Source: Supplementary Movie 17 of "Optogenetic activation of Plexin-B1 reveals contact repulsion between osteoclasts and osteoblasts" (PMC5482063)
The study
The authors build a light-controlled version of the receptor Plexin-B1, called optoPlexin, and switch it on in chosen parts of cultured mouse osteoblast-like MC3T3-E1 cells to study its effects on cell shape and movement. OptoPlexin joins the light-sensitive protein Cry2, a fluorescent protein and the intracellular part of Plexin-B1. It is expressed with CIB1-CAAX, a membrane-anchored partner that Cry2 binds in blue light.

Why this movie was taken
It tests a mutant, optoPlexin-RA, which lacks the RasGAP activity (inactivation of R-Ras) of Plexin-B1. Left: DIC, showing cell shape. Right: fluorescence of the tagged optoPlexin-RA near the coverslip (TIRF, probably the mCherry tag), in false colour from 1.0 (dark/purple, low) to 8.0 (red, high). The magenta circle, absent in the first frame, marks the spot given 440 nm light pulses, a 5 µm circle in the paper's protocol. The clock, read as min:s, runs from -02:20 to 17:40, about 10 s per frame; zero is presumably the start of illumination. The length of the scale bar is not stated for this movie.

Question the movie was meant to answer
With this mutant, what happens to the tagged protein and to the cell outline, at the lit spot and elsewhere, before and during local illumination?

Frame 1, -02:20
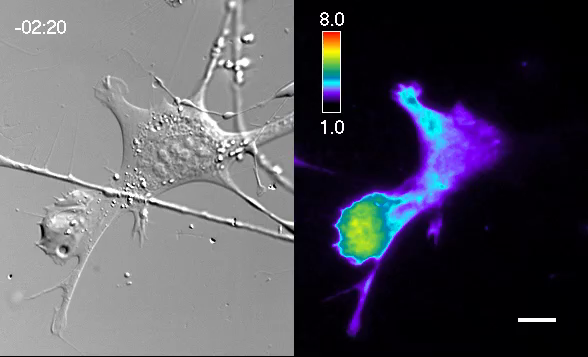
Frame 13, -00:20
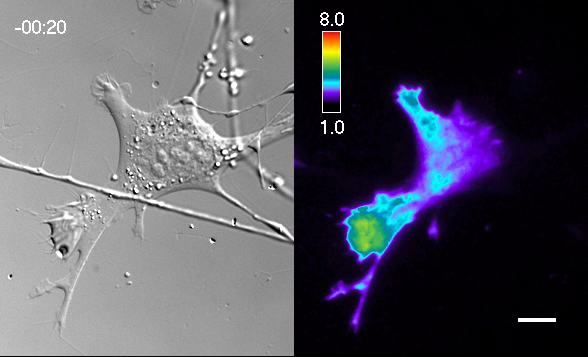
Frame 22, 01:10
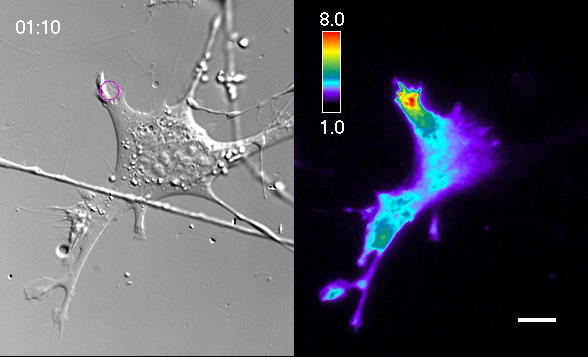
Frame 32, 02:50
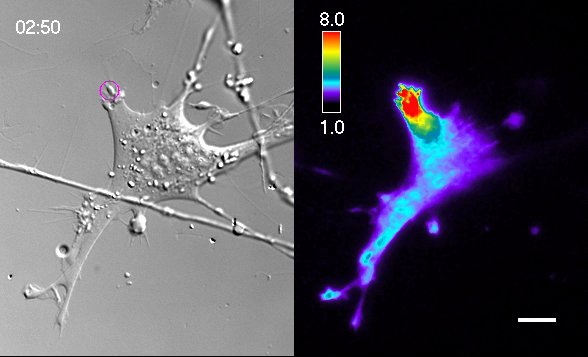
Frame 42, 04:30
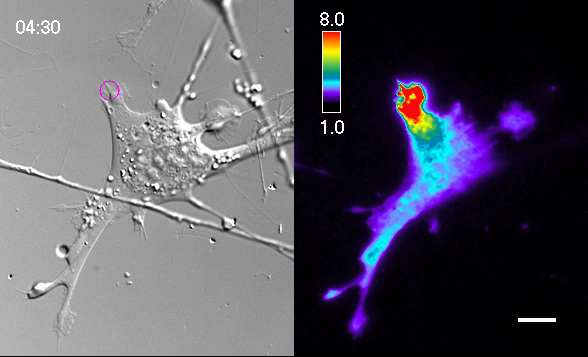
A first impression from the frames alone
The cell body moves toward the lit side while the arm tip holds its place. Seen: debris and the spot stay put, so there is no field drift, yet the nucleus shifts by very roughly 6-9 µm (by eye, using the 5 µm spot as a ruler), mostly before 09:00. It moves toward the concave margin and the lit arm. The far margin of the body recedes, a clear gap opens beside it, and the arm looks shorter from its base rather than from its tip. The notes follow edges only and miss this. Inference: arm length can fall without tip retraction. The body may be pulled toward an arm that stays well anchored when GAP activity is missing, or residual RhoA contraction may act on the arm base. Alternatively, the cell may simply have been migrating already, since the lobe was retracting before light.

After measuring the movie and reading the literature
Cell body shift: cell outline moved before light
In the single cell shown with a plexin that lacks its Ras-inactivating activity, the nucleus shifted about 4 µm by 9 minutes, mostly across rather than toward the lit spot, and the cell outline around it was already moving the same way before the light, although the nucleus itself turned that way only afterwards.

What could not be tested comes first: there is one optoPlexin-RA cell, with 2:20 of baseline, and no unlit, Cry2-only or ROCK-inhibited nucleus was tested. Cause and mechanism therefore remain inference.

The reader saw something real. Debris does not move, yet nucleoli tracked forward and backward shift by 3.7-4.6 µm between frame 1 and 09:00, and about 6 µm by the end. The size given, 6-9 µm mostly before 09:00, is too large. The direction also needs correcting. The nucleus goes left and slightly down while the spot lies up and left, 77° apart up to 09:00. Its distance to the spot rose for nearly two minutes after light and then fell, about 1 µm net from light onset to 09:00. The arm tip holds; shortening from the base was not clear.

Was it under way before light? For the outline, yes, in this one cell. The left margin advanced at 0.42-0.45 µm/min in the dark in four usable rows, kept that speed for two minutes, then slowed. The upper-right rim receded from the first frame in 4 of 4 rows, and the lower-left lobe was collapsing. For the nucleus, no: it drifted down, not left, before light. So the reader's own refutation test is met by the outline and not by the nucleus. The nucleus then made one burst at 2.2-3.5 min (1.45 µm/min, against about 0.3 otherwise), as lobe collapse ended and shortly after a bulb separated at the right. I read this as a catch-up, which is inference.

Other measurements also count against me. The component toward the spot turned from slightly negative to positive after light, and after 09:00 the motion lies nearer the spot direction than the lower-left arm. The YF cell sped up toward its spot after light, in 7 of 7 windows. The optoPlexin cell slowed and the delPBD cell was mixed. Still, 3 of 3 tracked cells of other constructs were approaching before light, including delPBD, which cannot recruit RhoGEFs. Two of those fits were poor.

The source paper plots one optoPlexin nucleus advancing to the spot (Supplementary Fig. 16) and finds no significant change in nuclear speed (Supplementary Fig. 17, a check, with a numerical rise at 2-3 min). It shows this cell without comment on its body (Supplementary Fig. 18).

I favour ordinary migration and remodelling (about 75%). A pull by the lit arm is unlikely (about 8%); an undirected light-triggered nuclear burst is not excluded (about 12%).

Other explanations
1. Lit arm pulls the body by residual RhoA contraction and strong anchoring (about 8%). For: tip held, turn toward the spot after light, late motion nearer the spot direction. Against: 77° off up to 09:00, first movement away, margins moving earlier and slowing, approach also in the one delPBD cell, which cannot recruit RhoGEFs. Force untested.
2. Light-triggered but undirected nuclear movement (about 12%). For: burst at 2.2-3.5 min; Supplementary Fig. 17 has a numerical rise at 2-3 min; YF cell faster after light. Against: Fig. 17 is marked NS and is for GAP-active optoPlexin; S11 slowed.
3. Tension released by the separating upper-right bulb or the collapsing lower-left lobe caused the burst (a sub-case of the main reading, perhaps 40%, untested). For: bulb separates around frames 22-28 and lobe collapse ends at that time. Against: the burst builds up and stops over about 80 s rather than decaying; the bulb may belong to a neighbour.
4. Drift or tracking artefact (<1%): debris fixed, forward and backward tracks agree. The remaining about 5% is unassigned.

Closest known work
Nearest opened: PMC5482063 (source). Same cells and tool; plots a nucleus moving toward the lit spot in one optoPlexin cell and no significant nuclear speed change in 21. Left as new: only the nuclear track of this one RA cell.
PMC5477492 (opened, passages): local RhoA activation draws actomyosin flow toward the lit region; the mechanism the reader suggests, but flow and traction, not nucleus.
Not opened: Wu et al. 2014, 'Actomyosin pulls to advance the nucleus in a migrating tissue cell' (PMC3907209, title only; unavailable). PMC12113259 and PMC5309899 (abstracts): opto-RhoA edge responses and traction. PMC3523968 (abstract): model of stepwise walking with tail detachment.

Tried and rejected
Colour-bar decoding as a cell mask decoded the background wrongly; those fluorescence areas and outlines were discarded for a brightness mask. Left-edge fit at y=170 caught debris. Rejected: stage drift, duplicates. A pull along the spot axis as the main motion up to 09:00 was rejected by direction and margins, but is less clearly rejected after 09:00. Searches found no RA-plexin nuclear case.

